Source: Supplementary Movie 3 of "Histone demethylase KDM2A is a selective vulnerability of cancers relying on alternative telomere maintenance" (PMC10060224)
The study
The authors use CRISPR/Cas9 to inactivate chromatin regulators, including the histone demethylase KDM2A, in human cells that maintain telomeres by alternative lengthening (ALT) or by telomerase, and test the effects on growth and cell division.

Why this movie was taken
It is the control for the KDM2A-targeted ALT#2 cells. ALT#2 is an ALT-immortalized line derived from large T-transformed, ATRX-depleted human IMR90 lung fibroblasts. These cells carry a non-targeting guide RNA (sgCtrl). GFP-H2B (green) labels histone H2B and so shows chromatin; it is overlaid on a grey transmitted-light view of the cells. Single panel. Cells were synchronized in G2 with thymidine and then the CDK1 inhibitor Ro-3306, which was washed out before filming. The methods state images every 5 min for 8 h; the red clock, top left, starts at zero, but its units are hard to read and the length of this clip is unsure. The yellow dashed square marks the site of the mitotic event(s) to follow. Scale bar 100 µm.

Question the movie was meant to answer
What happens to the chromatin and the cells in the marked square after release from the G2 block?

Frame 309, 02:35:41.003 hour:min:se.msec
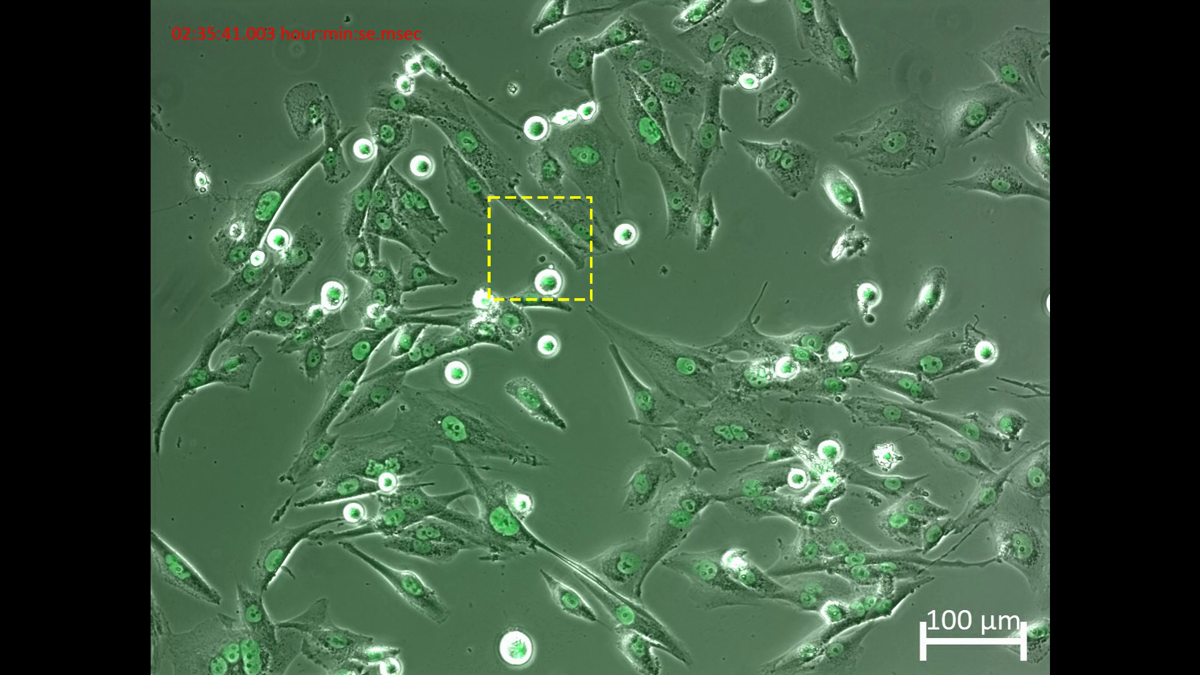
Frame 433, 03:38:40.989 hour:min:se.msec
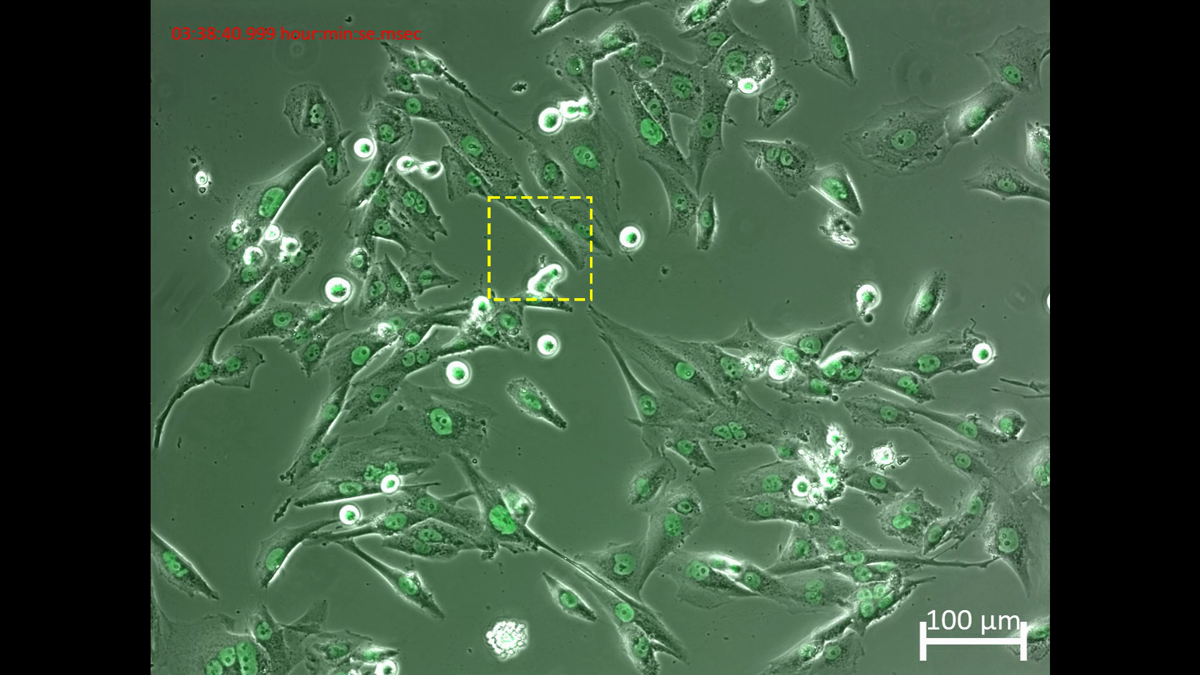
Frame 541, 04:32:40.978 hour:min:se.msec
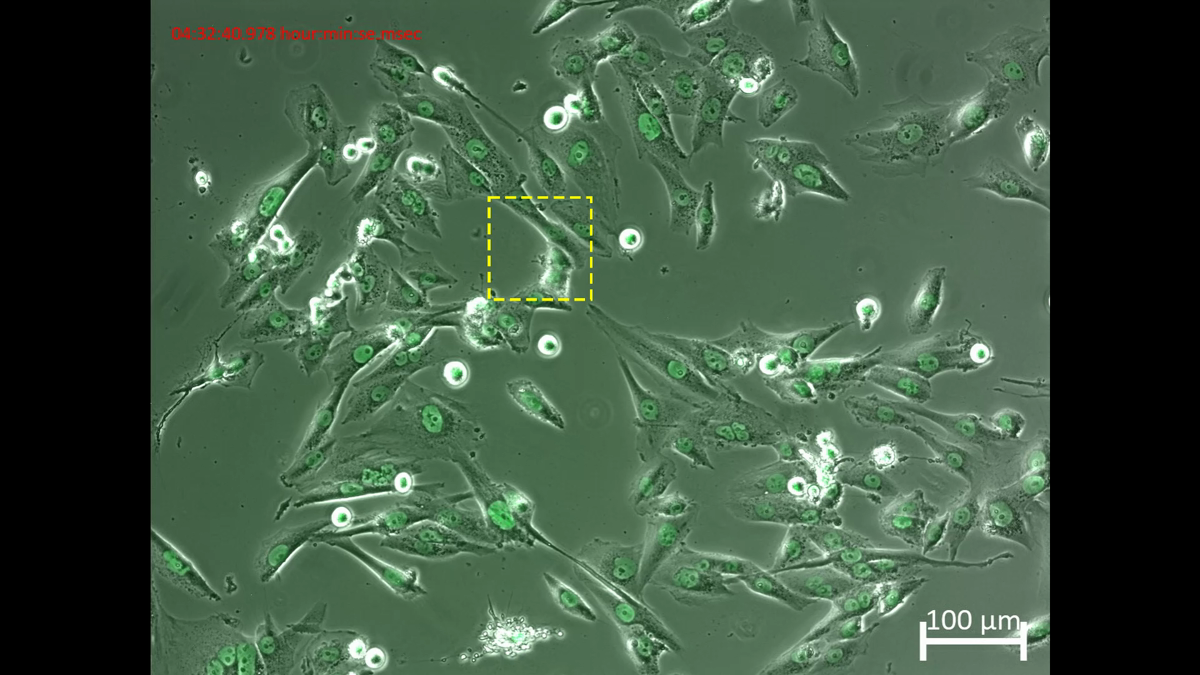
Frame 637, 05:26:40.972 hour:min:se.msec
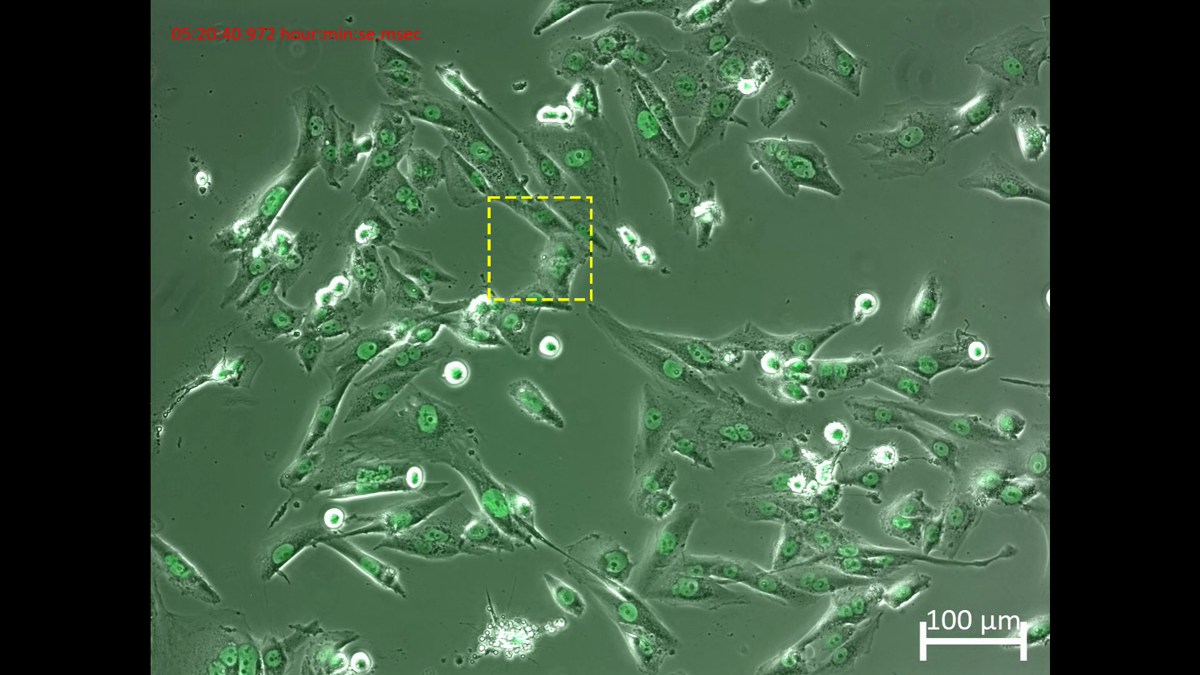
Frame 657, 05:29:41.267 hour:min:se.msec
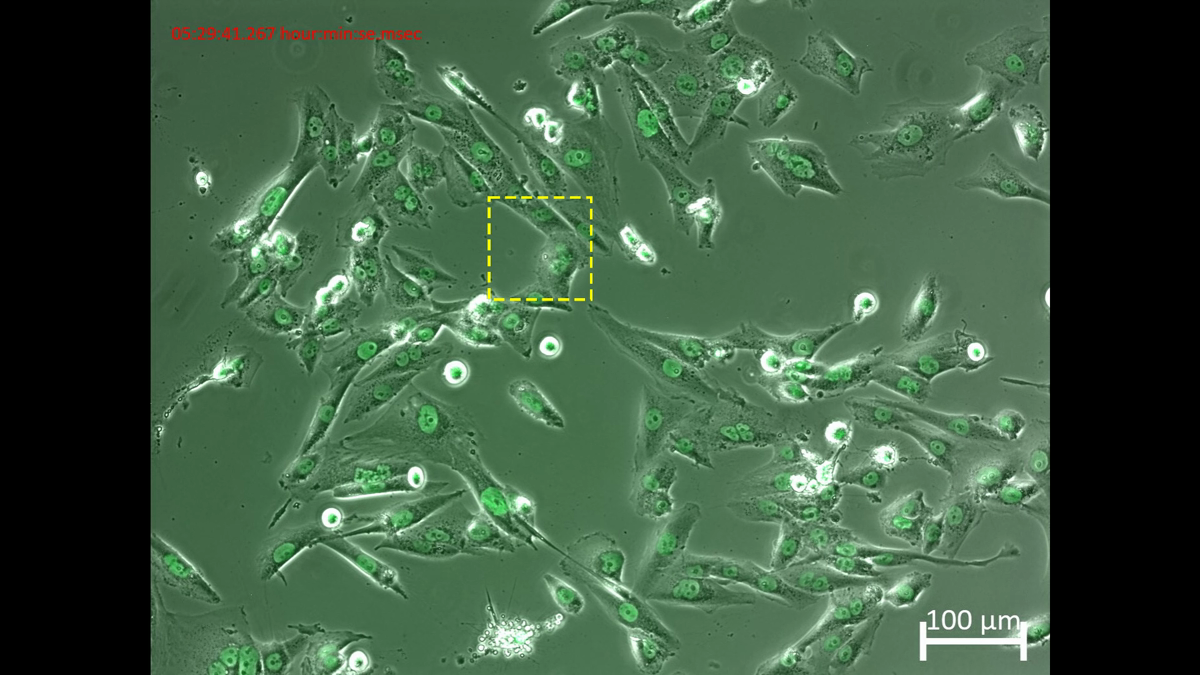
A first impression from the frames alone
One cell links a chromatin strand, a reversed furrow and a lobed nucleus. The cell forms two bodies by 2:35. From about 3:30 the bodies press together and a strand of GFP-H2B seems to join the two masses. The cell then spreads as a ragged body, and by about frames 578 to 770 its GFP-H2B lies in several bright clumps. This is the nearest thing in the movie to a full path from bridge to failed abscission to multilobed nucleus. In ALT cells, unresolved sister telomeres could produce such a bridge. Glare limits the view of the strand, and lineage from pair to lobed cell is inferred from position.

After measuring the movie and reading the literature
Dividing control cell rejoins, leaving a linked nucleus
In a control culture of human cells that keep their telomeres by recombination, one cell split into two bodies that sank back into what looks like a single cell, with two nuclear masses apparently joined by beaded chromatin; 5 of 12 dividing cells looked at closely, including the one the authors marked, clearly rejoined.

First, what could not be shown. No valid control separates a thin strand from the blur of two bright masses: the control at cell C is set by halo, and the one meant for cell B landed on a dimmer green object whose spread (5-11 units at 7 px) is as large as most early strand values. Cell fusion and any telomere cause had no marker.

What is seen is still clear. The cell rounds within the first hour, divides at about 2:20-2:26, and stays as two touching bodies for about an hour. From about 3:20 they draw together, then spread as one ragged cell. Tracking removes the doubt about lineage: the round cell on its left is separate and divides at about 5:20. Between the masses, green excess is negative until 3:20, where halo erases it, then unsteady, from -4 to 15, up to 3:56. The late picture is better: at 6:08-8:02 two masses with beads between them lie in a flat cell with no visible boundary, and the valley between them rises to 22-23. Failed cytokinesis is the simplest reading; a late chromatin link is likely, an early one unproven.

It is not alone. Of 12 dividing cells enlarged in this field, five clearly rejoin, one is becoming a single oval body, and six are unresolved. Only one of the five keeps a link, which counts against a bridge as the general cause. One of the five is the cell in the authors' own square: two masses at 4:14, then one spread cell with a two-lobed nucleus. Of 12 IMR90-T control strips, four are separate or probably separate, one rejoins and seven are unresolved. Cells were chosen by eye, so I claim no rate and no difference between lines.

The paper plots about 18% abnormal mitosis in control ALT#2 cells and does not split the kinds; the passages I read describe mitotic catastrophe in depleted cells, not regression. Its ALT#2 control stills stop at 4:15, and I could not match them to the marked cell. How cells were scored is not stated in what I read.

Bridge, regression, binucleate cell and lasting nuclear string are already documented with H2B-GFP in cells with eroded telomeres (PMC3343085). What remains is one example in an ALT line, and a caution: the control movie's marked cell appears to end undivided. Long mitosis after a two-drug block is at least as good an explanation as telomeres. Raw GFP stacks, a membrane marker, TRF1 imaging and a blinded count would decide.

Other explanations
1. Cytokinesis weakness after long mitosis (thymidine, 16 h Ro-3306, imaging light, large T), strand a by-product. For: 5 of 12 cells in this field clearly rejoin, 4 of those 5 without a persistent link; A, B and the marked cell were round for about 1.5 h or more. Against: of 12 IMR90-T control strips treated alike, 1 is clearly separate (a), 3 probably (d, j, m1), 1 rejoins (i), 7 unresolved. Cells were picked by eye, unblinded, so the contrast is weak. Likelihood 0.5 as main cause.
2. Two daughters lying together. For: phase contrast cannot prove fusion. Against: no boundary from about 6:08 to 8:02. Likelihood 0.15.
3. Link made by blur of two broad nuclei, or by halo. For: the stray control gave 5-11 at 7 px. Against: separate beads are visible and late values reach 22-23. Likelihood 0.5 for the early strand, 0.25 for the late link.
4. The lobed cell is another neighbour: tracking goes against it; below 0.05.
5. KDM2A loss: not applicable, sgCtrl.

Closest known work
Nearest, opened in passages: PMC3343085. H2B-GFP imaging of human mammary epithelial cells with eroded telomeres: persistent chromatin bridges, furrow regression, binucleate cells 4.6-12 h after anaphase, nuclear strings past 21 h. Same sequence. Differs: end fusion of short telomeres, no ALT; here regression takes about 1.5-2 h. Left as new: one example in an ALT fibroblast line, without proof of cause.
PMC12217976, opened in passages: unresolved bridges, abscission checkpoint, BLM loss gives binucleation; uses Ro-3306; passages read are not about ALT.
Not opened, abstracts or openings only: PMC5192180, PMC3411112, PMC6702736 (large-T fibroblasts binucleate after detachment), PMC2928297.

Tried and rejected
Tests the claim needs and that are missing: a valid blur control for the strand (tried in a check, failed); raw GFP without halo; membrane or tubulin marker for fusion; telomere marker for cause; a blinded count of all divisions per movie, including unsynchronized cells. Automatic valley measurement in C, M and D: halo or other nuclei captured the peaks (in M many values are about 0 or negative), so those cells were judged by eye. Match of Supp. Fig. 10a to the marked cell failed. A strand before 3:20 could not be tested. My first version gave wrong y positions for A and B and relied on the halo-driven control; both are corrected here.

